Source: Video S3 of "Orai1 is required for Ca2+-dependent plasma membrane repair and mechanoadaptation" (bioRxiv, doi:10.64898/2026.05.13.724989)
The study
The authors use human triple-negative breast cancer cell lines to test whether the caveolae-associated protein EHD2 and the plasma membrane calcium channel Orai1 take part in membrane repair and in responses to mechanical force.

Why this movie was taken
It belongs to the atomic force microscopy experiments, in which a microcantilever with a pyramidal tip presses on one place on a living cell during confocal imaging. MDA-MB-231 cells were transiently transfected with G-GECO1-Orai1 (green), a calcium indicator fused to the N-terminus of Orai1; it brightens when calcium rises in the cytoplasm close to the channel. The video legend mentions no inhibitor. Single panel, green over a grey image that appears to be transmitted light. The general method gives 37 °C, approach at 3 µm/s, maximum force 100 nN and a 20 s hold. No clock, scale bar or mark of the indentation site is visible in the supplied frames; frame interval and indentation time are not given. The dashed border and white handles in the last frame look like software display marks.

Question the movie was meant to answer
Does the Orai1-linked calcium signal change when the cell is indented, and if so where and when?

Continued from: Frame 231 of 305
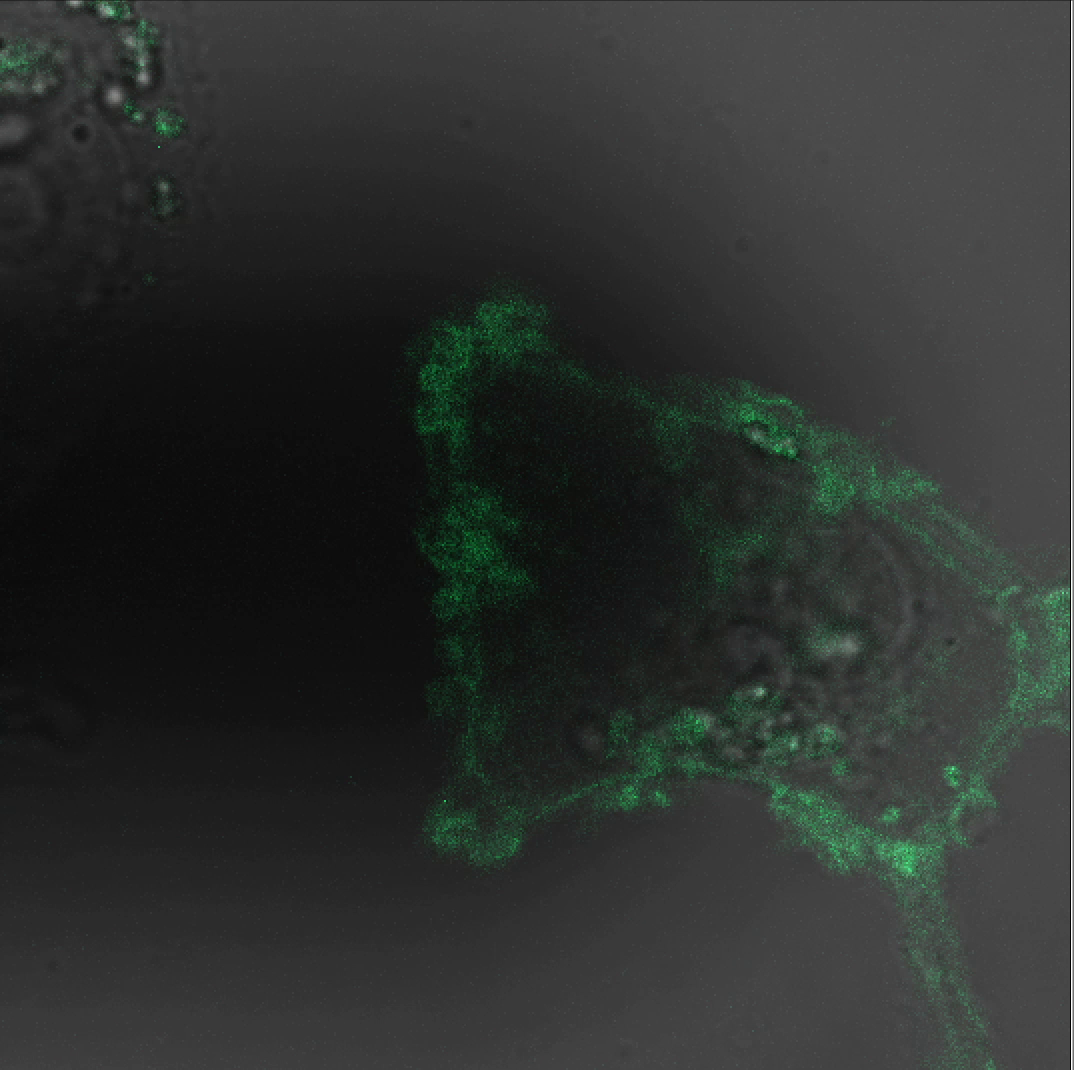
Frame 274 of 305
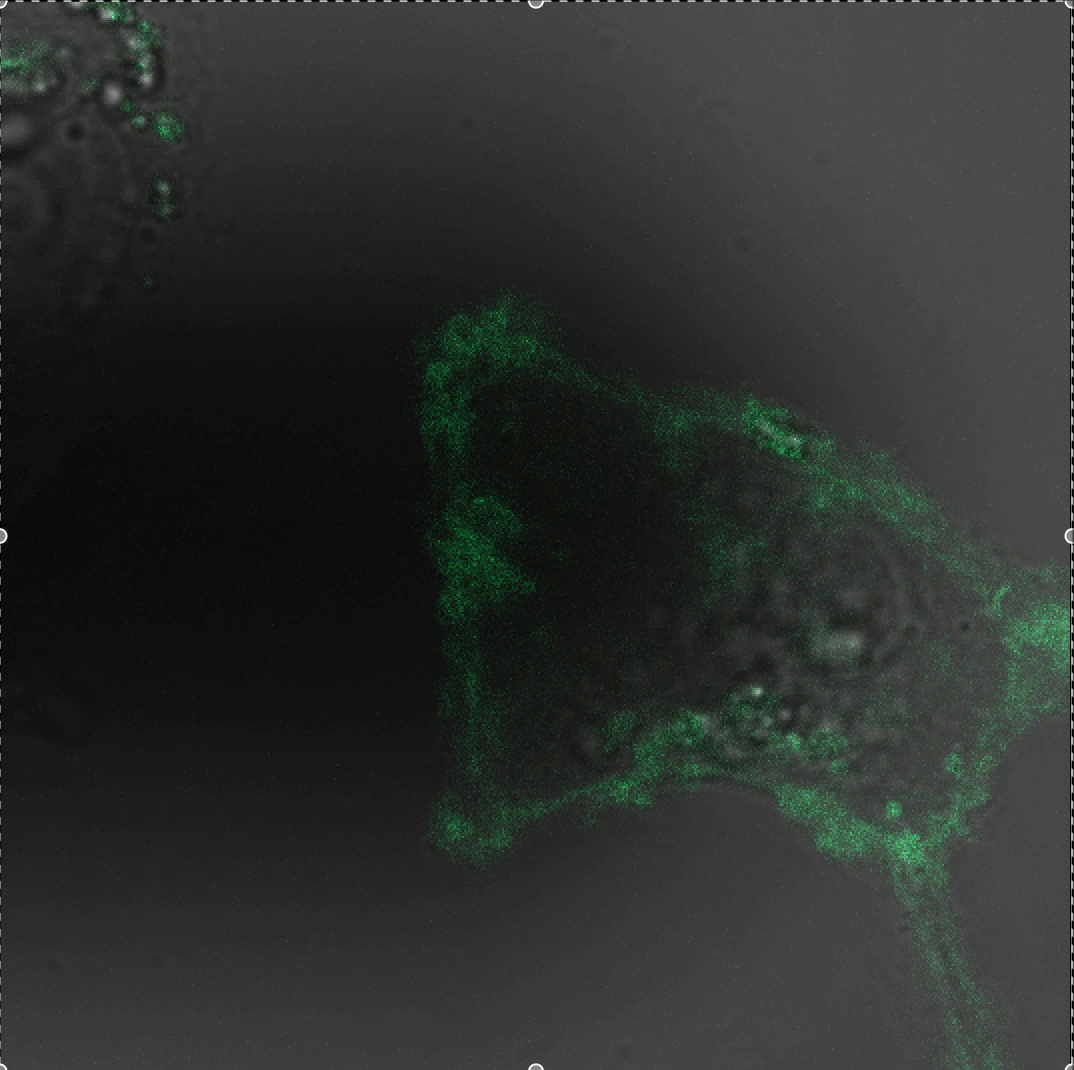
The cell is moving closer to its resting calcium level while its margins settle into simpler edges. G-GECO1-Orai1 dims gradually along the far lamella, the concave margin and the trailing process, with only small losses late in the interval. The slowing would fit extrusion and ER uptake nearing balance with a weakening influx, though bleaching or focus drift could contribute. The neighbour's bodies and most perinuclear bodies keep their signal. The junction with the second process, cut off by the field edge, stays bright, but its open loop has filled into a denser patch, so overlapping membrane is a likelier cause than renewed entry.

The broad folds on the margin opposite the concave side collapse into one band with fine spikes, perhaps filopodia or retraction fibres, and the small lobes on the concave side merge into its edge. Actin-driven ruffling is probably subsiding. The lever's shadow stays diffuse, with no sign of a second press, and the cell keeps its spread outline without delayed blebbing.

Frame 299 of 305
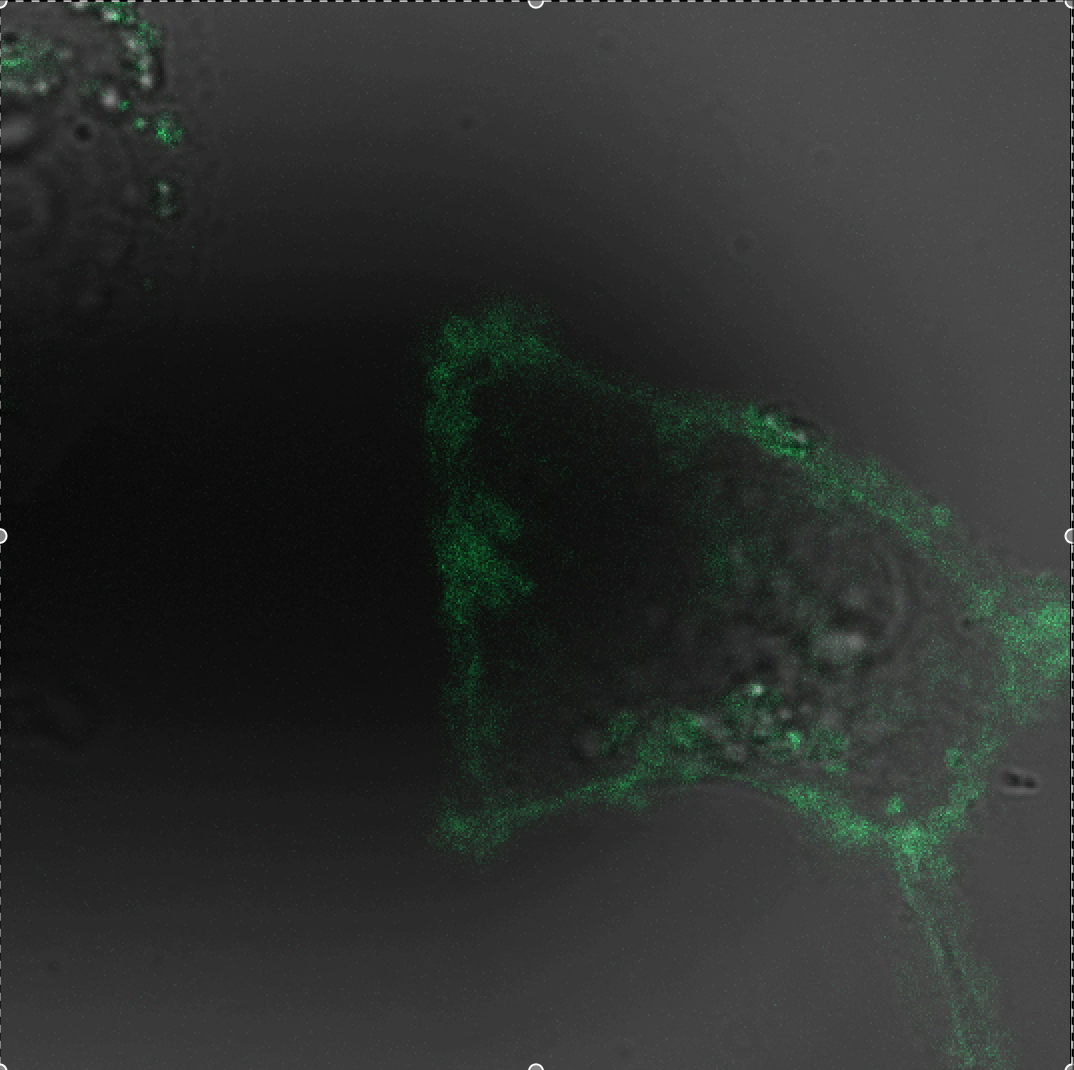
The cell has nearly levelled off in clearing calcium from beneath its membrane. G-GECO1-Orai1 loses only a little more signal along the far lamella, the concave margin and the trailing process, and no margin flares again. Extrusion and ER uptake are probably close to balancing the remaining influx. The margins still appear brighter than before contact, so weak store-operated entry or a small leak could persist. Slight softening of the ruffles means focus could also account for some of this small loss.

The edges keep quieting. The thick lobe beside the base of the trailing process thins into a flatter band, and the short hooked fold near the second process merges into the margin, as expected if actin ruffles are disassembling. The cell stays spread, without blebbing or retraction, so it has tolerated the press over the recorded period. The slow, cell-wide decline fits a calcium response better than a tip reflection, but cannot show whether the calcium came through Orai1, another channel, a tear or the ER.

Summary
The cell normally keeps calcium beneath its membrane far below the outside level, using pumps and closed channels. G-GECO1-Orai1 reports calcium near Orai1, whatever its source. Each acquired image is repeated over about eight or nine movie frames, and the first over 77. The tip's spot appears in four images; if the nominal 20 s hold was used, images are roughly 4–7 s apart.

Through frame 118 the reporter stayed faint while the margins ruffled and the lever descended. At 120 a compact spot, probably tip reflection, marked likely contact; the cell body shifted, and the reporter doubled or more near the spot but not on the trailing process. By 129 it had risen about twelvefold near the contact and about fourfold along the distal process, which then roughly tripled by 137. The spot was gone by 154 and the lever clear by 163, yet the margins stayed bright.

A slight decline began near the contact at 146, before the spot vanished. The fall was shallow until about 206, steepest from 206 to 231, then nearly flat, ending two to three times above rest. This fits PMCA and SERCA pumps outpacing influx, with a partly saturated sensor hiding the early fall. The ruffles flattened and the cell stayed spread, without visible blebbing or collapse.

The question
The Orai1-linked signal does change. It rises first near the probable contact, in the same image as the spot, becomes cell-wide one image later, and reaches the distal process last. It peaks at 137–146, outlasts the press and declines incompletely. This order fits spread outward from the pressed site; the distal process would be scanned last if scanning runs downward, so scan order does not easily explain its lag. Lever reflection could exaggerate the first local rise. The untouched neighbour does not respond, although its expression of functional reporter is uncertain.

With one cell and no channel block, Orai1 opening cannot be separated from other channels, ER release or a tear. In the same study's cytosolic R-GECO1.2 movies, indented wild-type, EHD2-knockout and ORAI1-knockout cells all brighten widely; the ORAI1-knockout cell is bright at 7 s and back to rest by 27 s. So Orai1 is not needed for the first rise in that cell, though it may prolong or amplify it. These are single cells sampled at different intervals.

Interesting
First, calcium stays high beyond the probable press, falling halfway near the contact about six images after the spot vanishes. This could mean store-operated entry, a slow leak or slow extrusion, and extra Orai1 from the fusion might prolong it. I am confident in the persistence but not the cause. Calcium-free medium, an Orai1 blocker or STIM1 loss, a membrane-impermeant dye and an ER calcium sensor would separate these.

Second, some rounded perinuclear bodies lose contrast and do not clearly recover, while the neighbour's persist. In the largest this starts at contact, when the cell body shifts and before the cell-wide calcium rise, and brighter cytoplasm then hides the bodies further. Displacement out of focus is therefore likelier than calcium-triggered lysosome exocytosis, which helps repair membranes in other cells (PMC4814109). My confidence is low. Z-stacks with a lysosomal marker and surface LAMP1 staining would test it.

Third, an inward-pointing patch on the lamella's far margin, the edge nearest the contact, is faint at 156, clear by 180 and still present at 299, holding its brightness through 206 while the rest of that margin dims. It could be a fold, a repair site or clustered Orai1. I am confident that it persists, but not what it is. A calcium-insensitive tag on Orai1, a membrane dye and EHD2 imaging would distinguish these.

